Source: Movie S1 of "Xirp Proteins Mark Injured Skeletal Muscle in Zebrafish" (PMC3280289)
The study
The authors injure skeletal muscle in zebrafish embryos, either with a drug or with a laser, and study how the muscle responds, whether cell proliferation is involved, and what the actin-binding Xirp proteins do in muscle and heart.

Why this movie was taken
It shows the laser wounding assay live, in skeletal muscle of an embryo 28 hours after fertilization. Embryos were anaesthetised with tricaine and wounded with a micropoint laser (435 nm) on a Zeiss Axioplan microscope carrying a camera. The view is a single greyscale panel that looks like transmitted light; no fluorescent marker is mentioned. The genotype is not stated for this movie. It is a live stream acquisition of 399 frames; the frame interval and total duration are not given, and no clock or scale bar is visible in the first and last frames. Two laser pulses are given, each marked by a yellow circle. Red arrows were added by the authors to point out places of interest.

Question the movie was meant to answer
What, if anything, changes in the muscle tissue at and around the targeted sites after each laser pulse, and when?

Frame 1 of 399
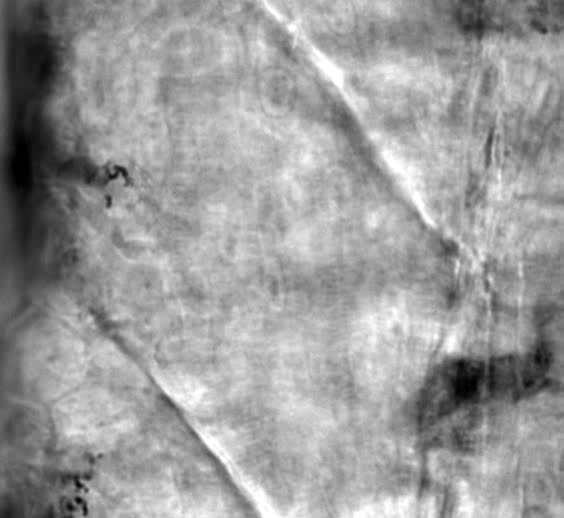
The muscle is intact here, before any laser pulse, and is the baseline for judging damage. The large block across the centre is probably one myotome, the muscle of a single somite, bounded by two oblique myosepta. These sheets of extracellular matrix stand out because they refract light differently from the muscle. In zebrafish of this age, elongated fibres span each segment and anchor at both septa through integrin and dystroglycan complexes, so force from sliding actin and myosin passes along the body. Here fibre outlines are faint, running roughly parallel to the body margin, and I cannot resolve individual sarcomeres with confidence. One septum meets lengthwise strands, probably near the horizontal myoseptum or the notochord edge, while the dark irregular patches are probably melanised pigment cells. Rounded outlines near the margin may be overlying skin cells.

Tricaine silences nerves by blocking their voltage-gated sodium channels, but in older zebrafish larvae usual doses did not stop muscle from contracting when it was stimulated directly [PMC4121177]. A pulse could therefore still excite a fibre, or let calcium flood in through torn membrane. The pulses will test whether injury stays local, spreads along a fibre or pulls on its attachments. Both septa now look continuous, and I see no gap, retracted fibre or dense clump of contracted muscle between them.

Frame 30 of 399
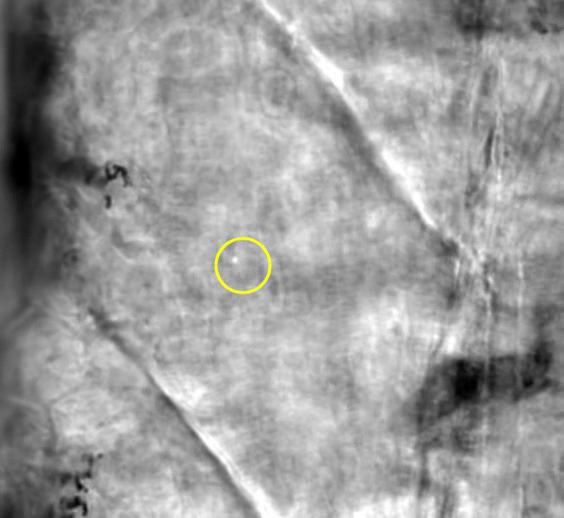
The muscle is receiving its first laser hit, midway between the two septa and well away from either attachment. The marked site still looks like the surrounding muscle at frame 29, and at frame 30 it holds one pinpoint bright spot far smaller than the segment. The spot is probably laser light or the flash of the pulse itself, though a tiny vapour bubble or freshly disrupted cytoplasm would also refract light; whether it persists will separate these.

Tightly focused pulses in other tissues deposit energy within a micrometre-scale volume, tearing membrane and cutting myofibrils by local heating and cavitation. If this pulse has opened a fibre's membrane, calcium should enter down its steep gradient and could drive contraction without any nerve input. The pulse could also excite the fibre directly, since tricaine at usual doses spares directly stimulated muscle in older larvae [PMC4121177]. No such response is visible yet: neighbouring muscle keeps its texture, both septa hold their position, and no fibre has retracted or clumped.

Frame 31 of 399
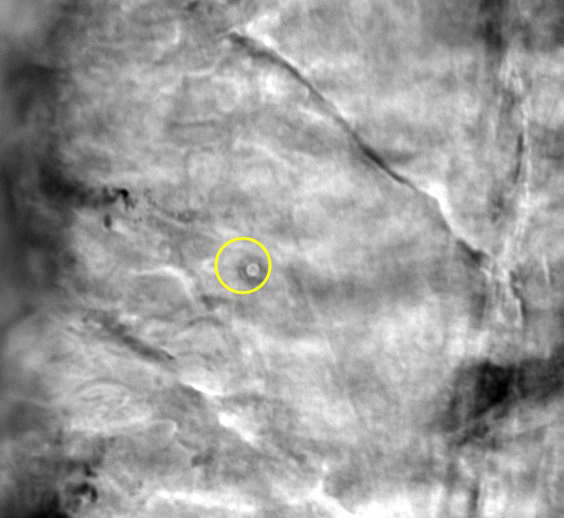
The wounded segment has probably just contracted. Within one frame of the hit, the two septa have drawn together along the fibre axis by a little over a fifth in line with the wound, and pigment cells near the margin have moved toward the wound from both sides. Tissue toward the midline has been pushed away from it. Shortening with sideways bulging is what fibres do when myosin pulls at nearly constant volume. The septum on one side is now kinked, suggesting uneven pull along it, and curved folds beside the wound may be skin or slack fibres buckling.

Calcium entering through torn membrane could drive this. Direct excitation of muscle by the pulse is also plausible, because usual tricaine doses act mainly on nerves in older larvae [PMC4121177]; a reflex twitch would need incomplete anaesthesia. A pressure wave or focus shift may contribute, since the plane has changed.

At the target, the pinpoint has become a small bright ring displaced with the tissue. That favours a cavitation bubble or a lesion over stray laser light. No fibre has visibly snapped, and whether the segment relaxes will help separate a twitch from lasting contracture.

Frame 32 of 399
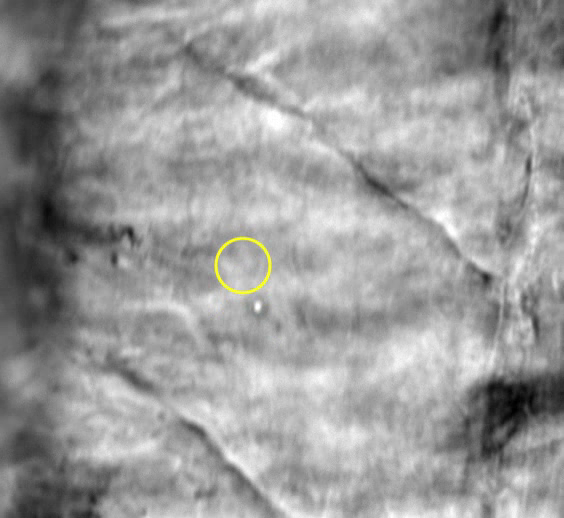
The wounded segment is still short while the surrounding trunk swings. Both septa, the pigment cells and the lesion have shifted together along the body axis in one frame. The displacement is about twice as large near the body margin as near the midline strands, which suggests that the trunk is bending or recoiling. In line with the wound, the septa have separated by only a few per cent, so the segment has regained little of its lost length, and the septum that was kinked now runs straighter.

Such a fast, coordinated movement fits a twitch bending the trunk, or elastic rebound, but with so little length recovered a lasting contracture of the wounded fibres remains possible. A changing focal plane also affects the apparent spacing.

The lesion has left the fixed circle by riding with the tissue, so it is embedded there. Its ring has become a compact bright spot, perhaps a shrinking bubble or a defocused one. Neither septum has visibly torn.

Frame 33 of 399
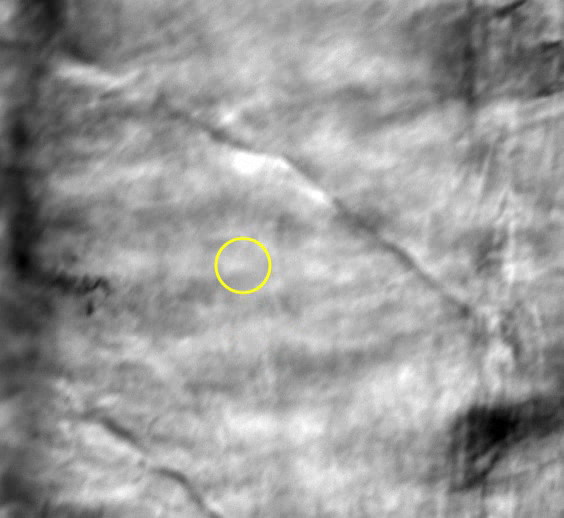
The trunk is still swinging in the same direction, and the wounded segment is being carried along with little further change in length. Both septa and the pigment cells have moved along the body axis and slightly toward the body margin, again farther near the margin than near the midline, so the near septum now lies more squarely across the fibre axis. The spacing between septa in line with the wound looks nearly unchanged, though the far septum is leaving view there, so this interval shows neither clear relaxation nor renewed shortening. Muscle in other segments is probably bending the trunk, or stored elastic strain is returning it; stage drift alone would not produce the gradient.

The lesion's bright spot is no longer visible where the tissue should have carried it. A vapour bubble that has collapsed or dissolved would explain this, but the altered septal contrast means the lesion may simply be out of focus. Its loss is not evidence of repair, and no torn septum or retracted fibre is visible.

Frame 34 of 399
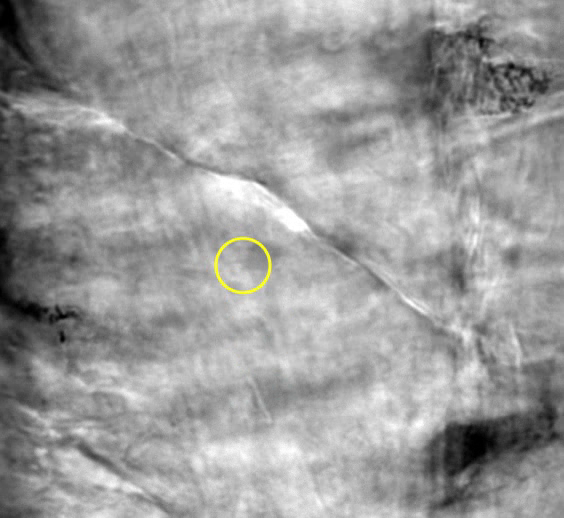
The trunk is still moving the same way and probably still bending, while the wounded segment rides along at nearly constant length. Both septa and the pigment cells have shifted along the body axis and toward the body margin. The axial step is a little over half of the previous one, so the swing is slowing, yet it is still nearly twice as large near the margin as at the midline strands. That gradient fits continued bending, driven by contraction or elastic recoil elsewhere; the sideways shift is almost uniform, so the whole trunk is also being displaced or rolled. The septa have kept roughly the same spacing where I can follow them, so the wounded fibres show no clear further shortening or relaxation.

The near septum and pigment granules are sharper, through refocusing or slower motion, and the septum can be traced as continuous toward the margin, arguing against a gross attachment failure. No bright lesion spot has returned despite the better focus, which modestly favours a collapsed bubble, although the lesion could lie at another depth. A short oblique line between the septa could be a skin-cell border or fibre edge; I cannot tie it to the wound.

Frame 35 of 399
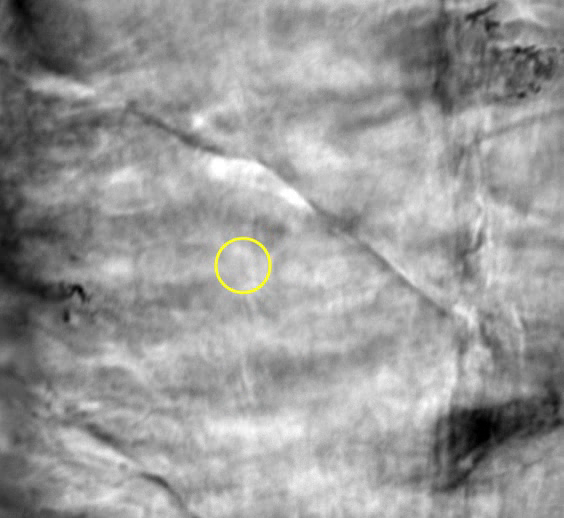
The trunk has reversed direction and begun to swing back, with the wounded segment carried along. Both septa and the pigment cells have moved back along the body axis, and the pigment cells also slightly toward the midline, after three intervals of travel the other way. A reversal within one frame fits elastic recoil after a twitch, or contraction on the trunk's opposite side, better than stage drift or fixed contracture. The septa may have separated by a few per cent, but blurred edges make this too weak to call relaxation.

Toward the body margin, the near septum now fades at a small hooked end. It was continuous one frame ago, and rounded outlines, probably skin cells, have appeared nearby, so a changed focal plane is likelier than tearing. A new bright spot lies across that septum in the neighbouring segment, so it is probably not the lesion. I still see no retracted or clumped fibre.

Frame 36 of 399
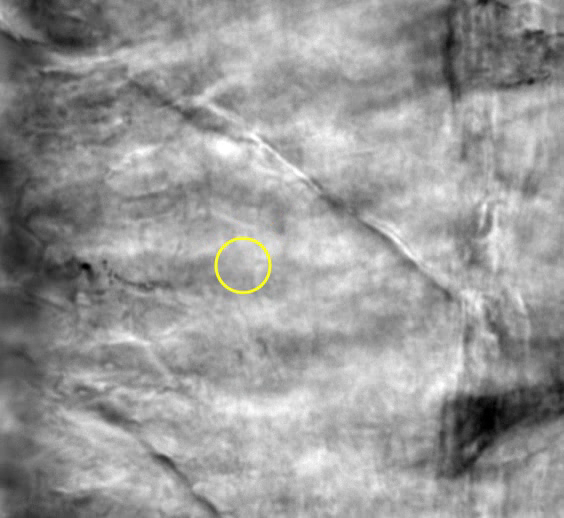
The trunk is still swinging back, and the wounded segment is being carried with it at nearly constant length. Both septa have moved about equally along the body axis in line with the wound, and pigment near the margin has also moved toward the midline. The displacement is again larger near the margin than at the midline strands, so the trunk is probably unbending, by elastic recoil or by contraction elsewhere, rather than simply drifting. This segment shows no clear relaxation or renewed shortening.

The near septum now appears as paired dark and bright lines that diverge toward the margin. This is more likely a tilted sheet, or skin-cell borders lying over it, than a split attachment, because the focal plane has changed again. The spot noted across this septum now sits where bright lines meet, probably a junction between skin cells, which further argues against its being the lesion. I see no identifiable lesion, retracted fibre or clumped muscle.

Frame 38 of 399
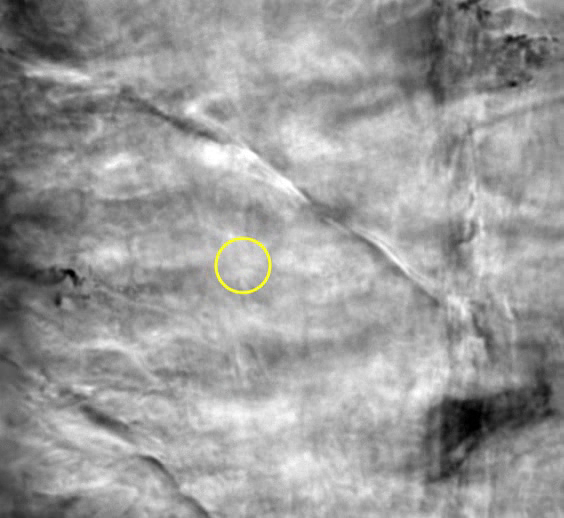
The trunk's swing toward the midline has ended, and it now carries the wounded segment back toward the body margin. Septa, pigment cells and midline strands first slide marginward almost together, with little axial movement. By frame 38 they have gone farther, and the near septum and pigment cells have also shifted along the body axis toward the far septum. Another reversal fits a damped elastic swing or renewed muscle activity elsewhere; its transverse direction suggests some roll of the embryo.

The far septum has hardly moved axially, so the segment may have shortened by a few per cent near the margin. Bending or a changed focal plane could produce the same difference, so this is not clear evidence of contraction.

The near septum's divergent pair has become a dark line beside a broader bright band, supporting a tilted sheet over a split attachment. The original target tissue still shows no resolvable lesion, retracted fibre or contracted clump.

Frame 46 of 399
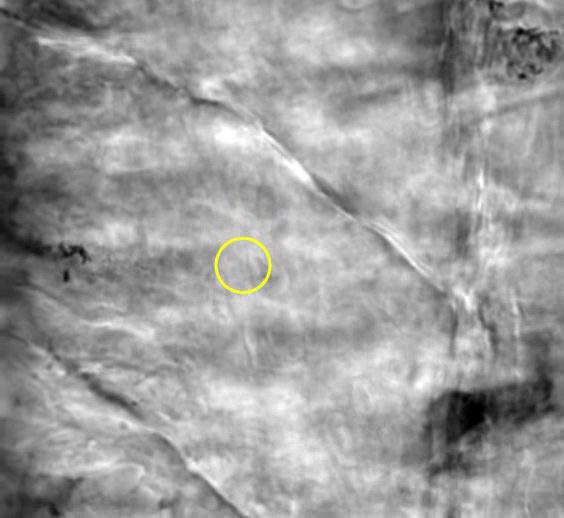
The trunk is settling, and the wounded segment rides with it at nearly constant length. After a brief pause, the near septum and marginal pigment reverse, drifting steadily toward the midline and back along the body axis, away from the far septum's side. This takes several frames, whereas the early swings covered similar distances in one or two, so it looks like viscoelastic recovery or fading muscle tone elsewhere rather than a fresh twitch.

Axial displacement is still larger near the margin than at the midline strands, so the trunk is probably still straightening. Both septa shift by similar amounts in line with the wound, which makes the slight shortening suspected at frame 38 likelier to have been bending.

The near septum is now sharper and continuous to the margin, with only a small step, further weakening the case for a torn attachment. Faint oblique streaks at and below the target may be fibre or skin-cell edges; I cannot identify a lesion, retracted fibre or contracted clump.

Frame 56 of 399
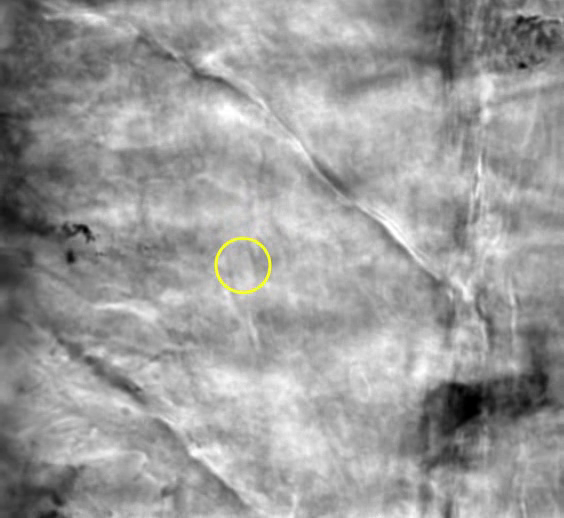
The trunk is still recovering slowly, continuing the same way without another reversal. The near septum and marginal pigment keep creeping along the body axis, away from the far septum's side and slightly toward the midline. Over ten frames they cover only about a twentieth of the segment's length, and the midline strands move less. Such a smooth, one-way creep strengthens the case for viscoelastic unbending or fading muscle tone over repeated twitches, although slow stage drift could add to it.

The septa may have separated by a per cent or two in line with the wound, too little to call relaxation, but there is no sign of a contracture tightening.

The faint streaks at and below the target have sharpened and now run roughly along the fibre axis, as does a thin line nearer the pigment. They are probably fibre edges coming into focus, though the streak below the target could also mark a damaged fibre. I see no open gap or dense clump, and both septa remain continuous where in focus.

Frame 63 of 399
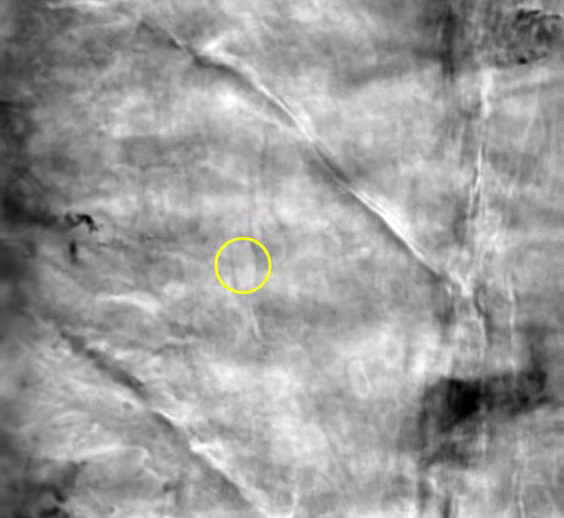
The wounded segment is probably still relaxing slowly as the trunk unbends, but it has not recovered its length. The near septum and marginal pigment keep creeping along the body axis away from the far septum, smoothly and without reversal. The far septum follows less than half as far and the midline strands barely move, so the septa have separated by roughly another two per cent in line with the wound. Even so, their spacing there remains about a sixth below its value before the pulse. A trunk still bent toward this side could account for that, because the midline is much less affected, and a tilting septum could add to it; a partial, lasting contracture of the wounded side also remains possible.

At the target, two faint, nearly parallel lines have sharpened around a paler band, and thin lines continue along the fibre axis toward the near septum. They are probably the edges of a muscle fibre rising into focus. The pale band could be damaged cytoplasm, with its myofibrils disrupted, or just refraction by an intact fibre. I see no gap, retracted end or dense clump.

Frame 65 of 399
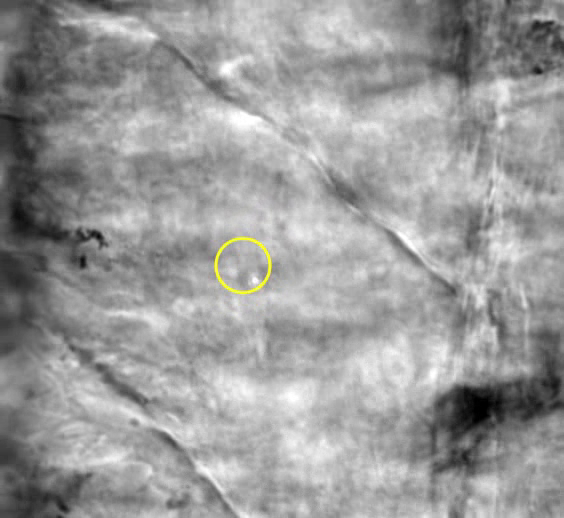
The muscle has very probably received its second laser pulse, at frame 64, again near the middle of the segment, and the slow recovery gives way to renewed trunk movement. A bright spot with a darker surround appears at the target, and the trunk has already begun to move. One frame later the spot is smaller and has moved along the fibre axis toward the far septum, roughly as far as the nearby tissue, so it is probably a shrinking cavitation bubble or a lesion embedded there, not stray light. Because the trunk had shifted under the fixed target, this hit probably falls about a seventh of the segment's length nearer the near septum than the first.

The second response differs from the first. Both septa and the marginal pigment shift together toward the far septum and the midline, and axial travel is greater near the margin, so the trunk is probably bending through muscle activity beyond the target. The septa approach by about a per cent at most, against over a fifth after the first hit. The segment was already shortened, which could limit a second contraction; reduced excitability, local damage or the different hit site could also explain it.

The fibre edges at the target have vanished, but the oval outline near the midline vanished too, so refocusing may explain both. I see no torn septum or retracted fibre.

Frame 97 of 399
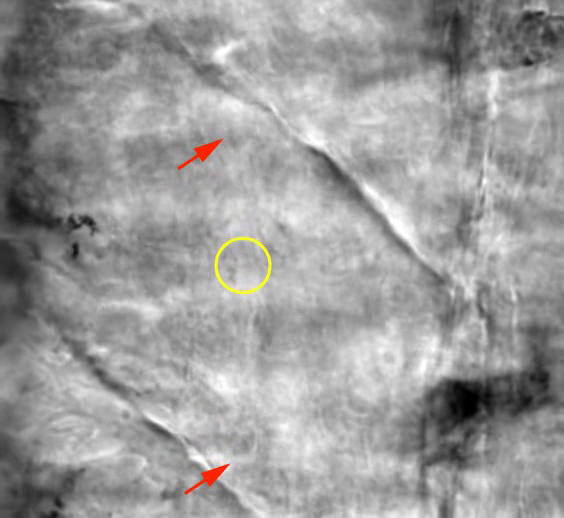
The injured fibre is probably retracting or breaking down in both directions from the hit. The authors' paired arrows, present from frame 72, flank the target and then separate along the fibre axis, one toward each septum. The muscle itself shows what they follow: a dark-edged boundary travels toward each septum while the surrounding tissue merely drifts, and on the near-septum side it leaves a paler, smoother track behind it. A darker patch with a curved rim gathers by the far-septum arrow.

Relative to the tissue, each arrow covers about 15 per cent of the segment's length by frame 97. Both start fast and slow sharply after about frame 83. A pull that starts quickly and dies away fits cut ends recoiling and overcontracting; in other muscle, calcium entering through damaged membrane causes such hypercontraction [PMC10499977]. A spreading front of myofibril disruption is possible too, and a clean cut end is not resolved.

The target's bright spot was gone by frame 66, favouring a short-lived bubble. The fibre edges returned soon after, so their loss at frame 65 was mostly refocusing; by frame 97 they have faded into mottled texture.

The trunk recoils toward the margin until about frame 70, then creeps toward the near-septum side with septal spacing nearly constant, so the retraction looks confined to one or a few fibres.

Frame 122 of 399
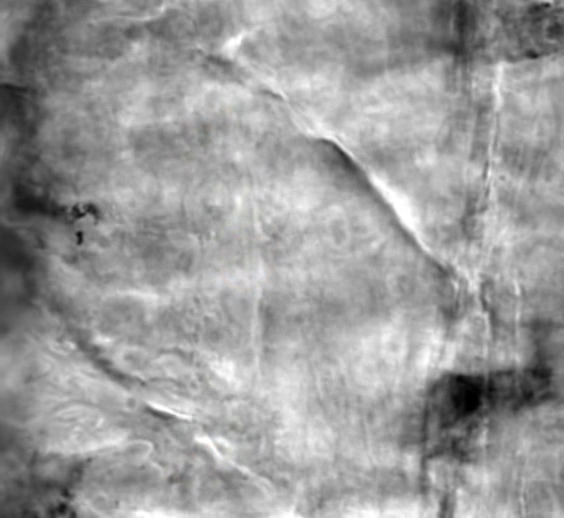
The retraction or breakdown in the injured fibre has probably reached both attachments. On the near-septum side, the dark-edged boundary in the muscle keeps advancing slowly, with the authors' marker beside it, and comes to rest close to the septum by about frame 112. The far-septum marker meets the septum by about frame 105, then shifts slightly back toward the target together with a bright piece of the septum. Retreat would naturally stop where a fibre meets its myosepta, and the markers are removed by frame 118.

From about frame 105, thin lines sharpen along the fibre axis through and beyond the target. They may border the emptied track of the collapsed fibre or its neighbours, but I see no definite cut ends.

The far septum now looks broken into offset bright pieces near that marker. The piece in line with the wound moves farther toward the target than the septum's marginal part, so local pulling is plausible, and partial detachment is possible. Both septa changed contrast as well, so refocusing contributes. Their overall spacing is nearly constant as the trunk creeps slowly toward the near-septum side and midline, so neighbouring fibres probably still hold most of the load.

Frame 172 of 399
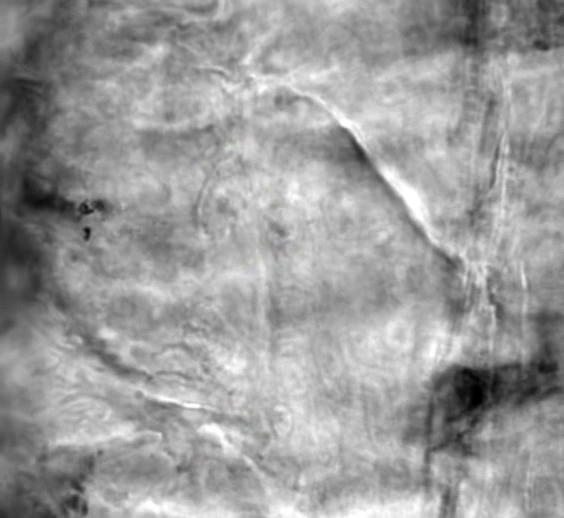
The wounded side of the segment probably begins a slow local shortening, and the first debris appears beside the attachments. In line with the wound, the near septum reverses at about frame 140 and is drawn back toward the target, while its midline end, the marginal pigment and the far septum end the interval farther toward the near-septum side. The septa there finish about four per cent closer. Uneven pull of this kind would bend the near septum's marginal end into the curve now seen. Focusing through a tilted sheet could exaggerate the curve, but should not make the two septa converge. Contracture or collapse of injured fibres could supply the pull.

Beside the far septum, the tissue grows steadily more granular and a rounded body appears between about frames 160 and 172. A small pair of dark, rounded bodies also forms against the near septum. Both could be swollen membrane-bound fragments of the fibre, though cells cannot be excluded.

From about frame 130 a thin curved line emerges between the target and the near septum, on the marginal side. It could be a membrane rim of a retracted fibre or a skin-cell border; it does not advance relative to the tissue. The far septum's offset pieces persist. No open gap or repair is evident.

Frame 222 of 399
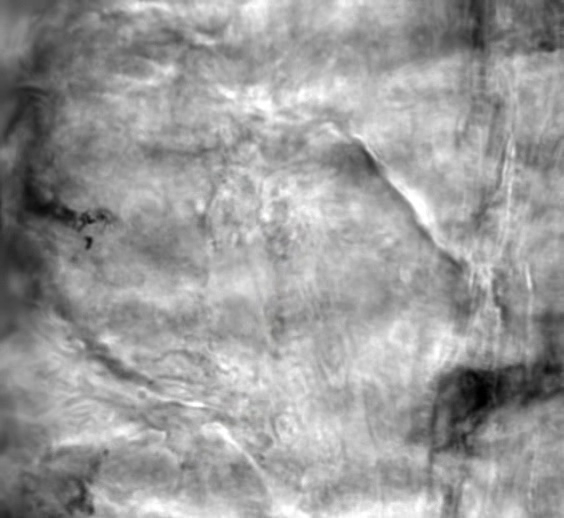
The injured muscle between the target and the near septum is probably breaking into coarse debris while the wounded side goes on shortening. From about frame 180 the smooth curved line becomes beaded, and granules and small bright bodies build up beside it, largely in place relative to the tissue. They reach toward the septum's marginal end by frame 222. Fragmenting myofibrils, swollen organelles and membrane vesicles could look like this; in other injured muscle, calcium entry activates proteases that degrade myofibrils. The line now borders the patch, favouring a damaged-fibre rim over a skin-cell border. The dark bodies against the near septum enlarge, as swelling vacuoles would.

Texture rises only in the injured areas while muscle nearer the midline and at the margin does not sharpen, so refocusing alone is unlikely, although overlying skin could contribute.

In line with the wound, the near septum is pulled toward the nearly stationary far septum, cutting their spacing by roughly eight per cent; toward the midline the near septum hardly moves. Its curved marginal end becomes patchy. Local contracture or collapse of the injured fibres dragging on their attachment fits this better than whole-trunk bending, which would not leave such a sharp step along one septum. Disturbance of its matrix is possible, as is tilt.

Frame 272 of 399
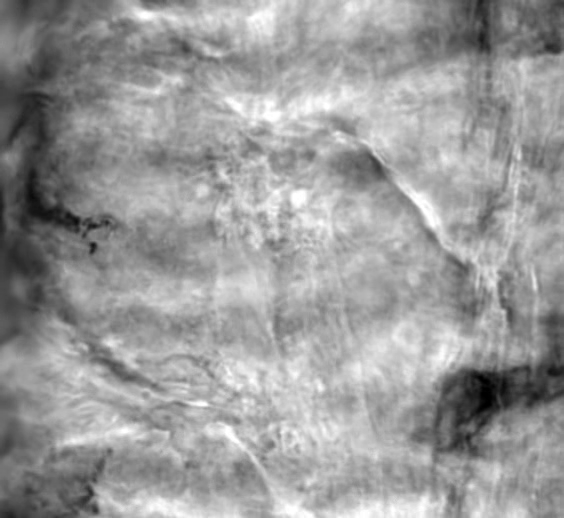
The injured fibre or fibres are probably still disintegrating, and the wreckage is now gathered mainly near the two attachments. Beside the near septum, the granular patch coarsens and extends toward the midline. A diffuse bright area there condenses into a compact rounded body by frame 247 and stays put relative to the debris, as would a swollen vesicle or membrane bleb; an arriving phagocyte cannot be excluded without a marker.

Next to the far septum, the tissue also grows more granular, with more rounded bodies, while the stretch through the target stays smoother and is crossed by sharpening thin lines along the fibre axis. This fits contents retracted or collapsed toward both ends, leaving a partly emptied sleeve of membrane and matrix, though the lines could be intact neighbouring fibres coming into focus.

The curved rim by the near patch breaks up among the granules. In line with the wound, the near septum is still drawn toward the target, but more slowly, and the spacing falls by a further three or four per cent. The midline part of that septum stays nearly still, so intact fibres there probably hold their length while the injured side shortens.

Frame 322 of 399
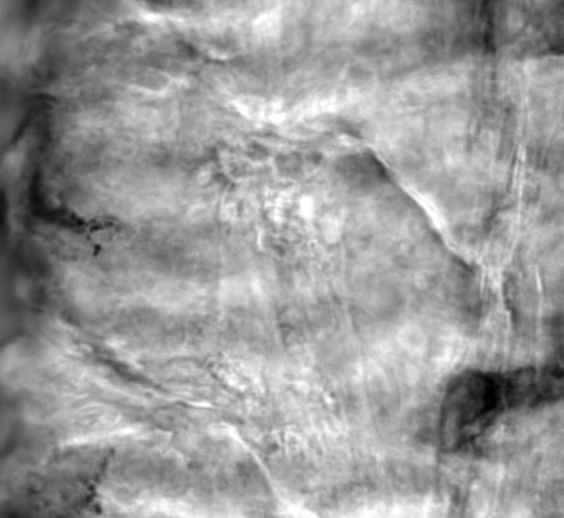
The injured fibre's debris near the near septum is probably still being remodelled, with fine granules giving way to coarser, rounded bodies and short curved strands. The compact bright body persists and lengthens slightly along the fibre axis while drifting little more than the septum beside it. That fits swelling or fusing membrane-bound material better than a migrating phagocyte, though a stationary cell remains possible. A second bright body appears on its midline, target-facing side around frames 289 to 297, then becomes paler and broader by frame 322, perhaps as a vesicle swells, ruptures or leaves focus.

Most of the patch stays in place, but a few granules on its midline side extend slightly toward the target, so fragmentation is now mostly local. Granular material beside the far septum continues to build up. The thin lines through the target remain, in a stretch still smoother than either end, so the emptied-sleeve idea stays open but unproven. Both septa move slightly toward the midline with nearly constant spacing and no new break: the wounded side has stopped shortening, either because the contracted remnants are spent or because surviving fibres now resist. I see no sign of resealing or repair.

